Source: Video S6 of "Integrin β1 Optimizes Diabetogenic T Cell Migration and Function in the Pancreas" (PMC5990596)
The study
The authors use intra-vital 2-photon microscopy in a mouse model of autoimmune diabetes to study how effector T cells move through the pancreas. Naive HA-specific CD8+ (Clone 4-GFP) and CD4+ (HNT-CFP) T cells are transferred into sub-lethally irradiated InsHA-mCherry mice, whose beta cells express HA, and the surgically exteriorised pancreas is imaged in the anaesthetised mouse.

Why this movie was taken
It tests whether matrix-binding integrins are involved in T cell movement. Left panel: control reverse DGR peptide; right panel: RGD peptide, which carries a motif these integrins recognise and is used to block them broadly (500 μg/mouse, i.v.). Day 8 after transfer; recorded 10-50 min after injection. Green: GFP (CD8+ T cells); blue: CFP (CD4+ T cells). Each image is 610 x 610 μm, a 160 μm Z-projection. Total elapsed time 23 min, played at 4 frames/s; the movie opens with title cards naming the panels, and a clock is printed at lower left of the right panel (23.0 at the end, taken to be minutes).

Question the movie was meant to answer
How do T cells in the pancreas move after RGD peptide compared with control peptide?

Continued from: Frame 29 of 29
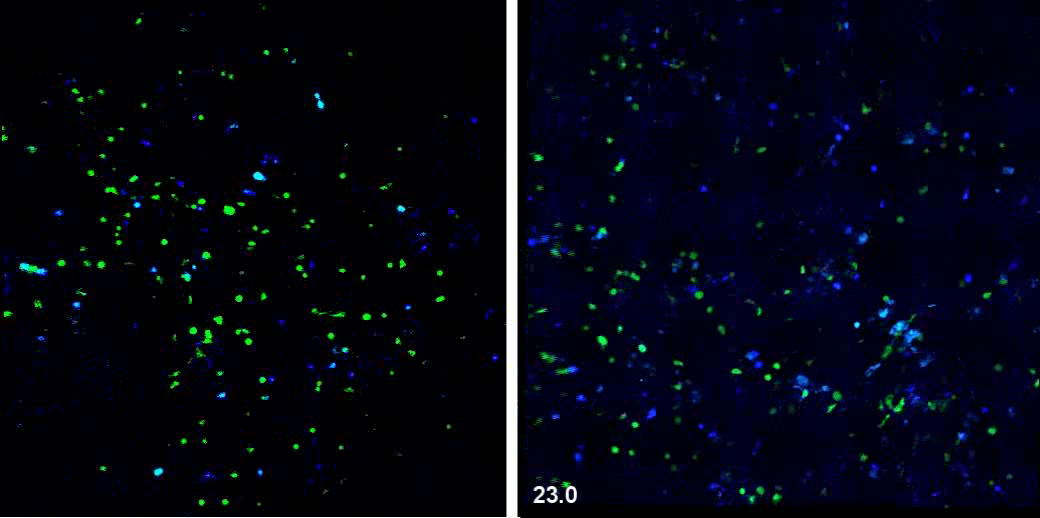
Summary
HA-specific effector T cells infiltrate the pancreas and search tissue whose beta cells carry HA. A crawling T cell pushes out an actin front and contracts its rear with myosin; integrins can couple that force to matrix, or the cell may squeeze through with little adhesion. Recording falls 10–50 min after injection, so any block was probably established at clock 0, when CD8+ and CD4+ cells were already widespread in both animals. In control tissue, CD8+ cells crawled throughout, most often in a dense group: fast ones covered 23–50 μm from 3 to 7 min, and one large cell ran about 120 μm over 23 min. CD4+ cells crawled too, one by about 84 μm in ten minutes. Many scattered rounded cells stayed put. After RGD, most CD8+ and CD4+ cells held position or changed shape nearly in place, while a minority crept directionally, mostly at 3–6 μm/min. At 23 min many still occupied their earlier sites.

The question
After RGD, T cells crawl less often and more slowly. Approximate tracking puts 87% of CD8+ minute-steps below 3 μm/min, against 58% in control, and about 7% against 23% of CD8+ cells travel more than 9 μm in three minutes. Clearly CFP-only CD4+ cells differ similarly (about 8% against 35%). The contrast holds in every interval; frames 9–13, 17–20 and 20–24 show it best. The movie answers partly. It favours RGD-binding integrins contributing to traction without being essential. There is one region per treatment, no pre-injection baseline, and uneven image quality. Regions and animals vary: control cells in this study's separate antibody recording crawl more than these controls. In the same mouse model, T cells arrest over 80% of the time inside islets even without blockade, against 47% (CD8+) and 59% (CD4+) in exocrine tissue (PMC5778106), so an unseen islet could also slow cells.

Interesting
1. Control CD8+ crawling is about twice as common in the dense group as elsewhere, where many rounded cells stay fixed. Local matrix, chemokine or antigen may license movement. I am fairly sure of the pattern, unsure of the cause. Imaging beta cells, vessels and collagen together, with tracking before and after chemokine-receptor blockade, would test it.

2. Some RGD-treated CD8+ cells stay elongated, bend or stretch with little travel, yet elongated cells still move more often than round ones. Actin may keep working while coupling to matrix is weak, or antigen may tether them. Confidence is moderate for the shape changes, low for mechanism. Actin and calcium reporters, αv- or β1-deficient T cells, and MHC blockade could separate these.

3. In RGD-treated tissue a large CD8+ cell crawls about 20 μm to CFP+ cells near the dual-signal cluster, stays there for over ten minutes, then moves off. It may have stopped on a CD4+ cell or a phagocyte presenting antigen, even with RGD present. The approach and stop are fairly clear; contact is not, because depths are merged. Phagocytes do gather beside T cells in this model (PMC5778106). A CD11c reporter, spectral imaging and single optical planes would test it.

